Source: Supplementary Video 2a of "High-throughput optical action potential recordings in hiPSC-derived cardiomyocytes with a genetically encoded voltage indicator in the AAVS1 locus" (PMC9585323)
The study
The authors use human induced pluripotent stem cell lines carrying a voltage-sensitive fluorescent protein (VSFP), driven by the CAG promoter in the AAVS1 locus. They differentiate these into heart muscle cells and test optical recording of electrical activity in 2D and 3D culture.

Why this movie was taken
It belongs to the 3D part. Day-15 ventricular cardiomyocytes were seeded on a decellularized slice of pig left ventricle (cut 300 µm thick). After seven days, patches went into biomimetic chambers with mechanical preload and 0.5 Hz electrical stimulation for two weeks. This live patch is at day 21 after reseeding. Green is Clover (a GFP variant), one half of VSFP; its partner mRuby2 (red) is in a companion movie. Depolarization increases energy transfer from green to red. Single panel; scale bar 50 µm. Frame interval, and whether the patch was paced during filming, are not stated.

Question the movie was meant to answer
How is the green reporter signal distributed in a living patch, and does the patch or its signal change during the recording?

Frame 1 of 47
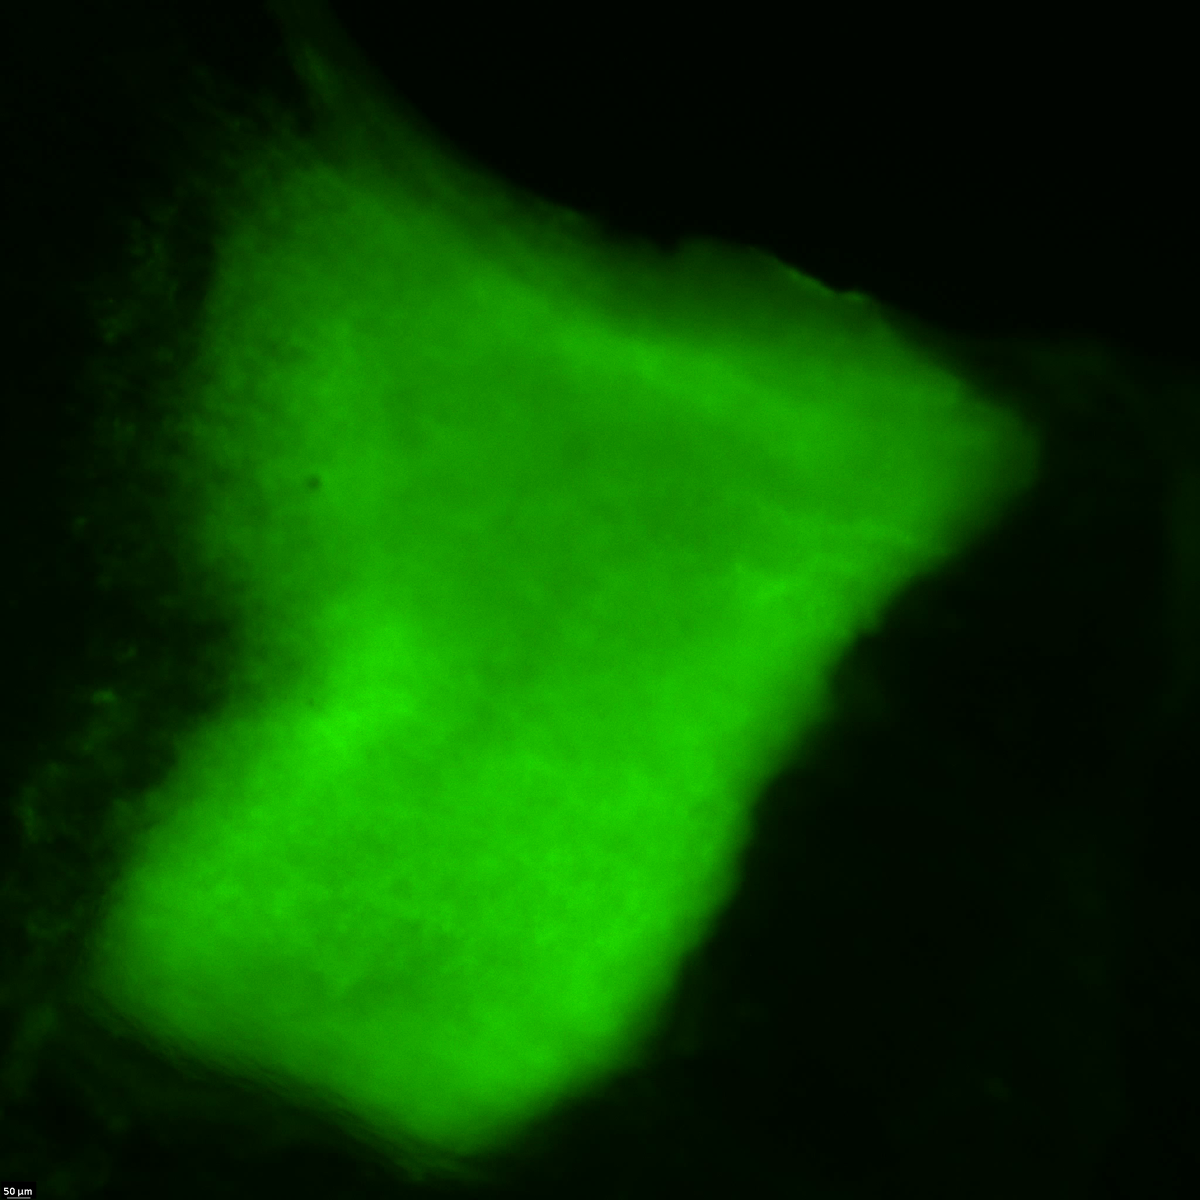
The human stem cell-derived ventricular cardiomyocytes have formed a compact, millimetre-scale muscle mass on the pig heart matrix, and they still express the voltage sensor 21 days after reseeding. Clover fills nearly the whole patch, as expected from a CAG-driven reporter in the AAVS1 safe harbour. The cells probably lie several layers deep, since out-of-focus light merges them and hides single cells and membranes. Brighter zones along the flanks and in one half therefore more likely reflect thicker or denser tissue, or higher expression, than a difference in voltage. Along one side the signal breaks into faint specks, which could be sparse cells or autofluorescent matrix, and a tapering strand leaves one corner, perhaps tissue drawn out under load.

In working heart muscle, gap junctions pass depolarization from cell to cell, and calcium entry then triggers myosin to shorten the cells. VSFP's voltage-sensing domain sits in the membrane; depolarization shifts it and increases energy transfer to mRuby2, so Clover should dim slightly with each action potential. Contraction also moves tissue and changes brightness, so Clover alone cannot cleanly separate voltage from motion. This single frame shows a populated, reporter-expressing patch; whether it is resting or mid-beat cannot yet be told.

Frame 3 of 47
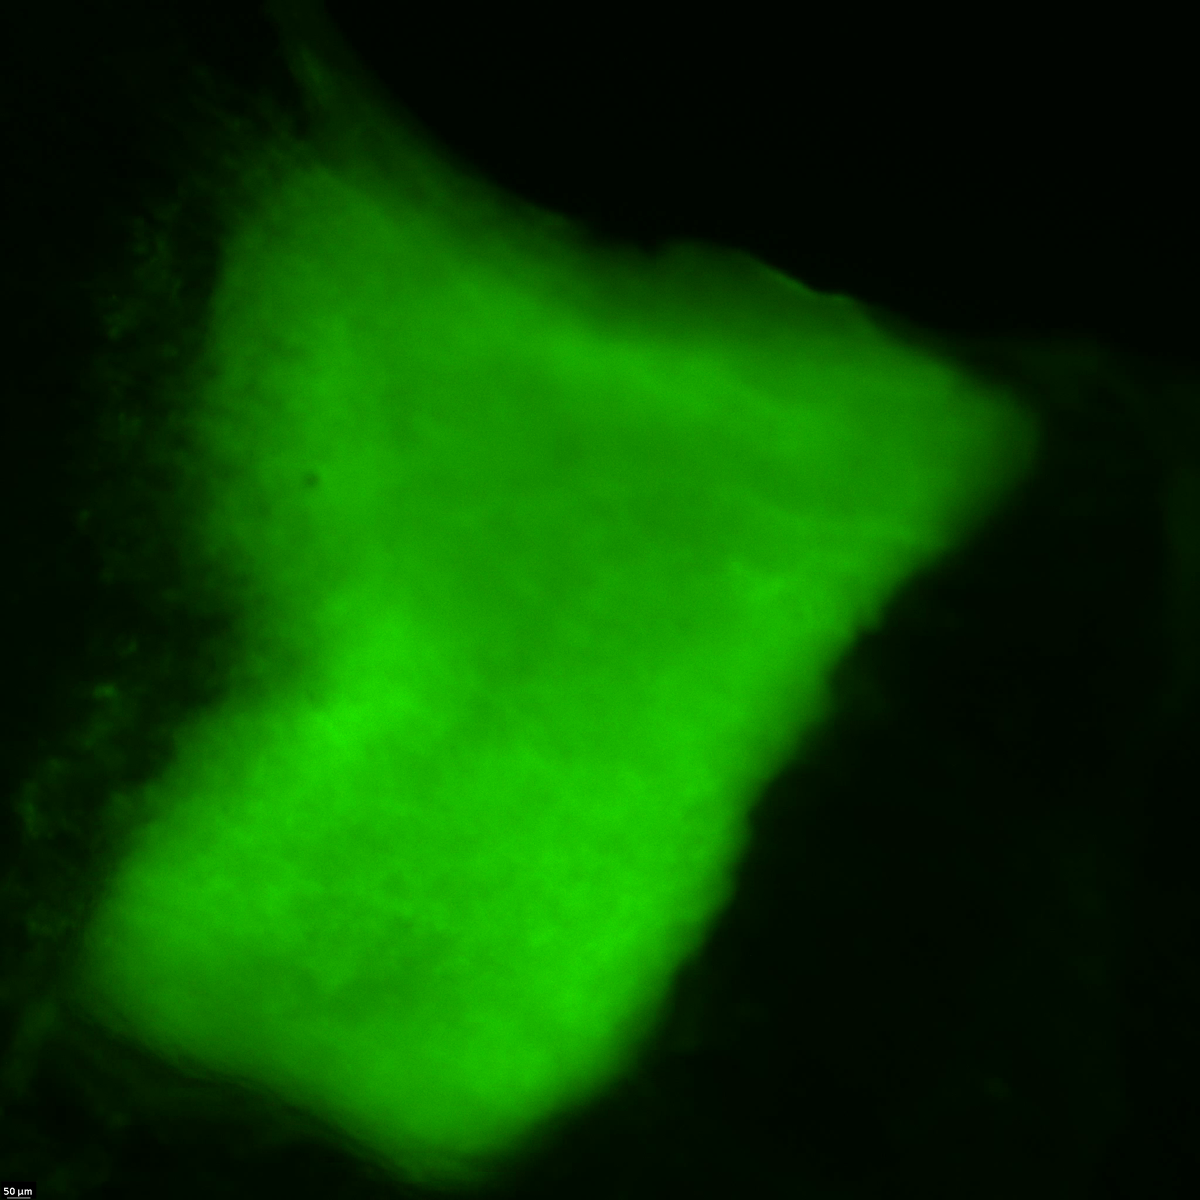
The patch has changed shape, so the tissue is mechanically active or being pulled. It was still unchanged one frame earlier, so its starting shape was stable. The end opposite the tapering strand, with its mottled interior, now bulges outward by roughly 20 µm. Meanwhile the opposite far corner and the margin running from it to the strand draw inward by about 15–30 µm. The specks and the small dark spot move only about 10 µm, in other directions, and the faint fringe beyond the bulging end stays put, which argues against simple stage drift.

Cardiomyocytes shortening in the half that draws in, and stretching softer or less active neighbours at the other end through the shared matrix, would probably produce this uneven displacement. Tracked tissue keeps almost the same area overall, so this is redistribution of strain more than whole-patch shortening. A push from outside cannot be excluded.

Clover's bright and dark zones largely travel with the tissue, supporting the earlier view that they reflect thickness or expression. There is no clear patch-wide dimming, so this interval shows movement but no separable voltage signal.

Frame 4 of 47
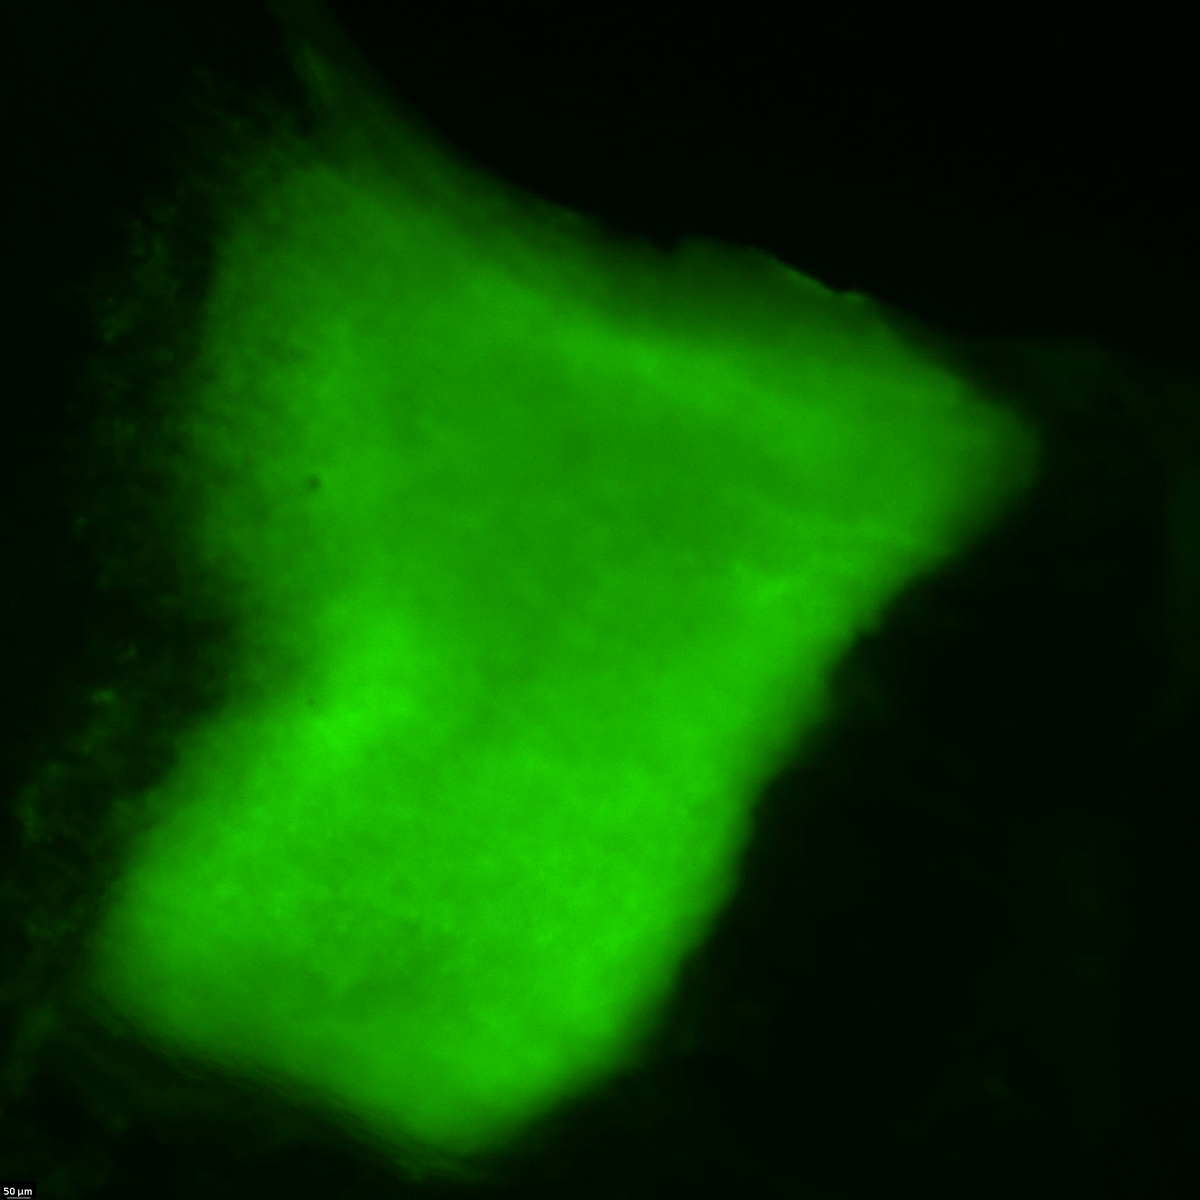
The patch now largely reverses its last deformation, which fits a beating muscle better than steady drift or creep. The end opposite the strand draws inward: its bulged corner retracts, and the flank facing the specks pulls back toward the interior. The opposite far corner moves away from the strand end, undoing its earlier shift. Meanwhile the small dark spot and nearby specks move slightly toward the retracting end, so that part of the patch becomes a little shorter.

Such shortening could come from cardiomyocytes there pulling as myosin cycles on actin. Equally, cells and matrix stretched in the previous interval could be recoiling as tension falls elsewhere, so the movement does not yet identify systole. An outside push remains possible until the motion repeats.

Clover stays bright without a clear patch-wide change. The mottled interior looks slightly crisper, probably because tissue shifted in focus, so small brightness differences should not be read as voltage.

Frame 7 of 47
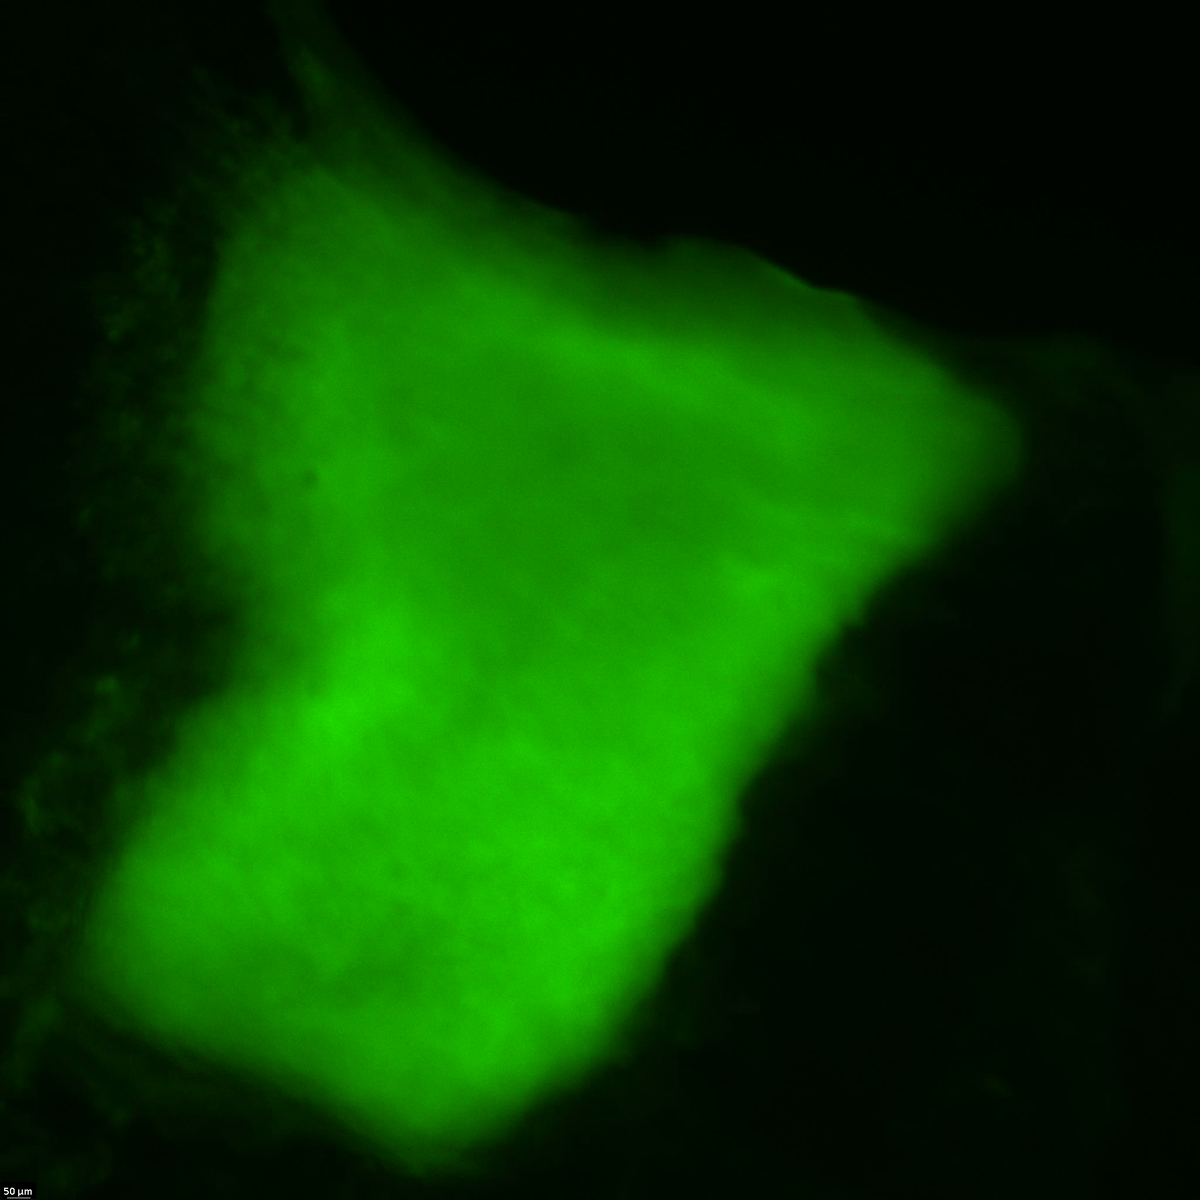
The muscle now contracts as a whole, a different deformation from the first one, after two intervening frames at rest. The far corner and the free flank pull inward by about 30–60 µm, and the interior of the end opposite the strand moves about 40 µm toward the strand and the specks. The end's tip does not bulge out as it did before. The flank there bulges about 20 µm toward the specks, but the free flank comes in further, so that half narrows. Tracked tissue loses about 5% of its area, with shortening of 2–3% along both axes.

Shortening spread through the patch is what cardiomyocytes pulling together on the matrix should produce, and it makes this the likelier systole. Drift or a simple push would not shrink tissue in both directions, although buckling or tilting in depth could exaggerate the shrinkage, and the blurred interior does suggest movement in depth.

Clover now dims across nearly the whole patch: tissue followed as it moves loses about 3%, and the total falls almost 6%, while the specks outside do not dim, which argues against a lamp flicker. Compression alone should crowd the reporter and brighten it. The direction fits depolarization passing more energy to mRuby2, but loss of light through depth movement remains possible from Clover alone.

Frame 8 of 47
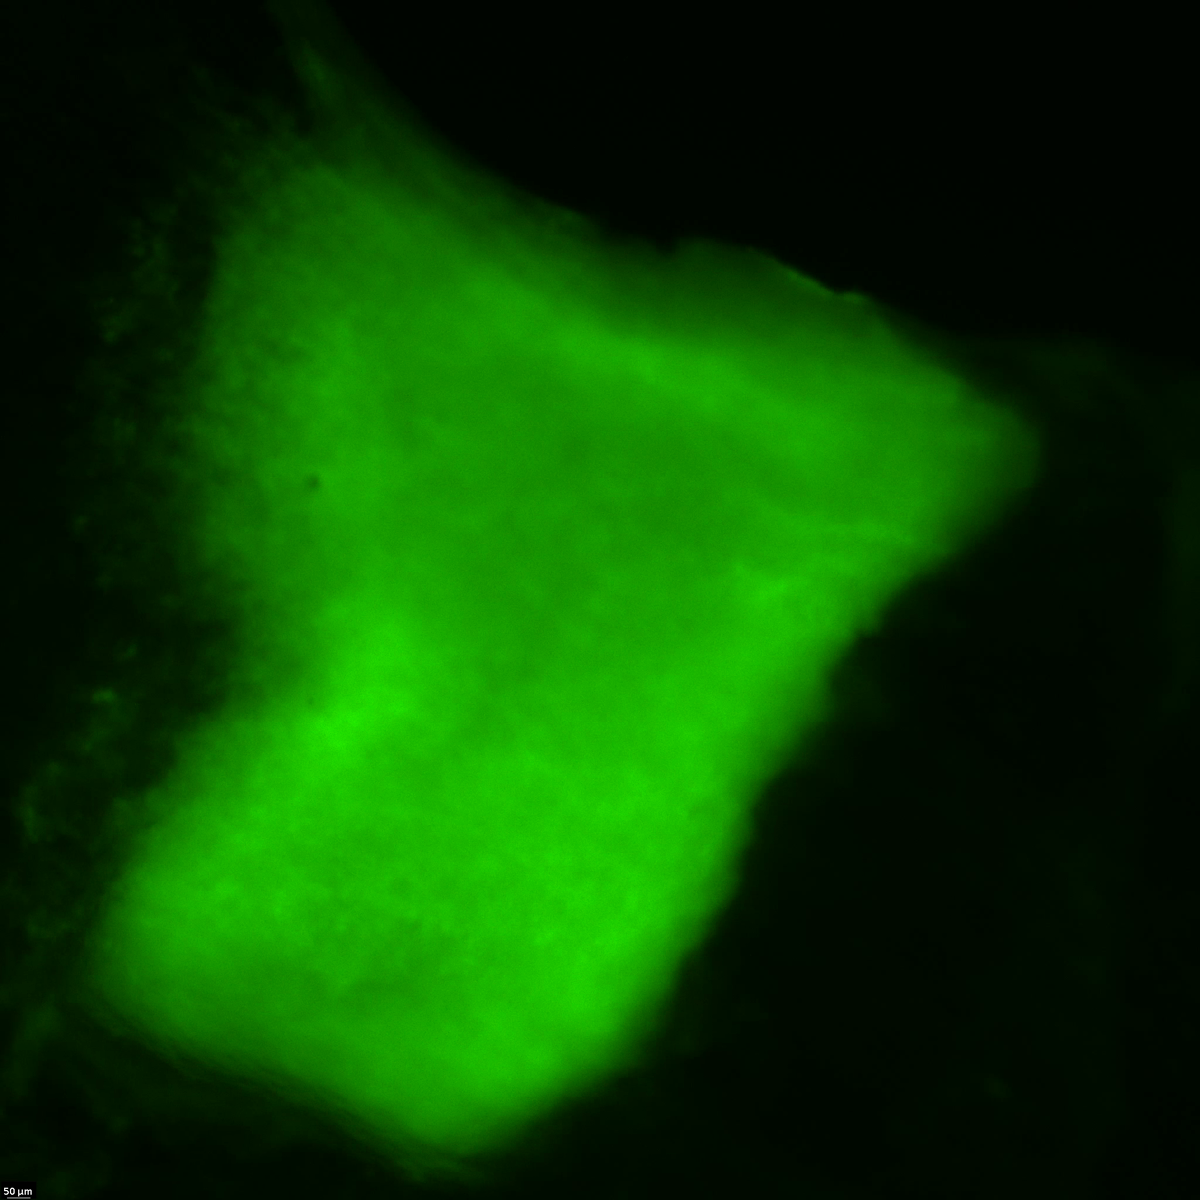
The muscle springs back to its rest shape, ending a second excursion, so rhythmic beating is now the best explanation for the motion. The end opposite the strand swings away from the specks, while the free flank and far corner move outward together by tens of micrometres. The dark spot shifts about half as far, and the tissue re-expands throughout, regaining the few per cent of area it had lost.

Both observed returns were essentially complete within one frame interval, as expected if cardiomyocytes switch together between tension and relaxation. Re-expansion over the whole patch makes this the likelier relaxation, with elastic recoil of the matrix probably helping as myosin releases actin. Regular outside pushing is less likely, because it would have to squeeze the tissue in both directions at once.

Clover recovers with the shape, rising about 6% in total to its earlier level. A dimming that reverses so completely is not bleaching. It fits repolarization after the beat, but the interior also sharpens again, so part of the recovery may come from the tissue returning to focus.

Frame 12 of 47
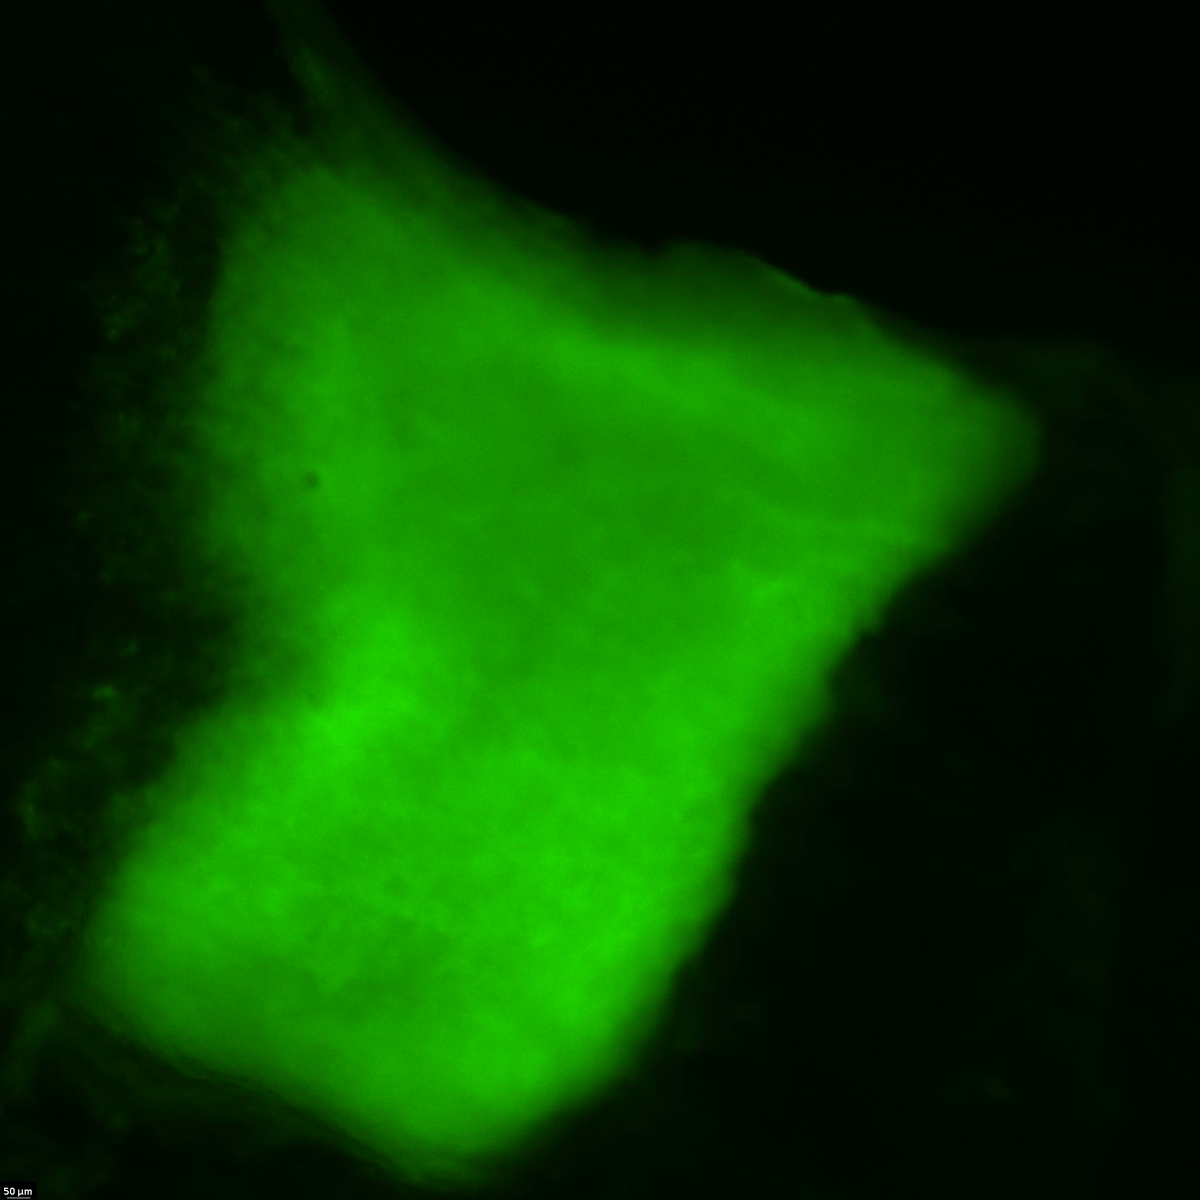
The muscle repeats the uneven deformation of the first excursion, after three frames at rest. The end opposite the strand bulges outward by about 15–25 µm, covering some of the faint fringe, and its mottled interior softens. The far corner and the margin running from it to the strand are drawn inward by about 15–30 µm, while the upper free flank hardly moves. The dark spot shifts about 10 µm. Landmarks lie within several micrometres of where they were in the first excursion, so this is a reproducible state of the beat, not a stray weak one.

Tracked tissue keeps almost the same area, unlike the whole-patch shortening of the second excursion. Cardiomyocytes near the far corner and its margin are probably still under tension while the other end has yielded and is being stretched through the shared matrix. The second excursion and this one could then be different moments of the same beat, sampled out of step with the frame interval. Beats that truly differ in strength or pattern are the alternative.

Clover falls only about 1% in tracked tissue, mostly in the bulging half, and the total barely changes. The deeper dimming therefore accompanies the whole-patch shortening, not every movement.

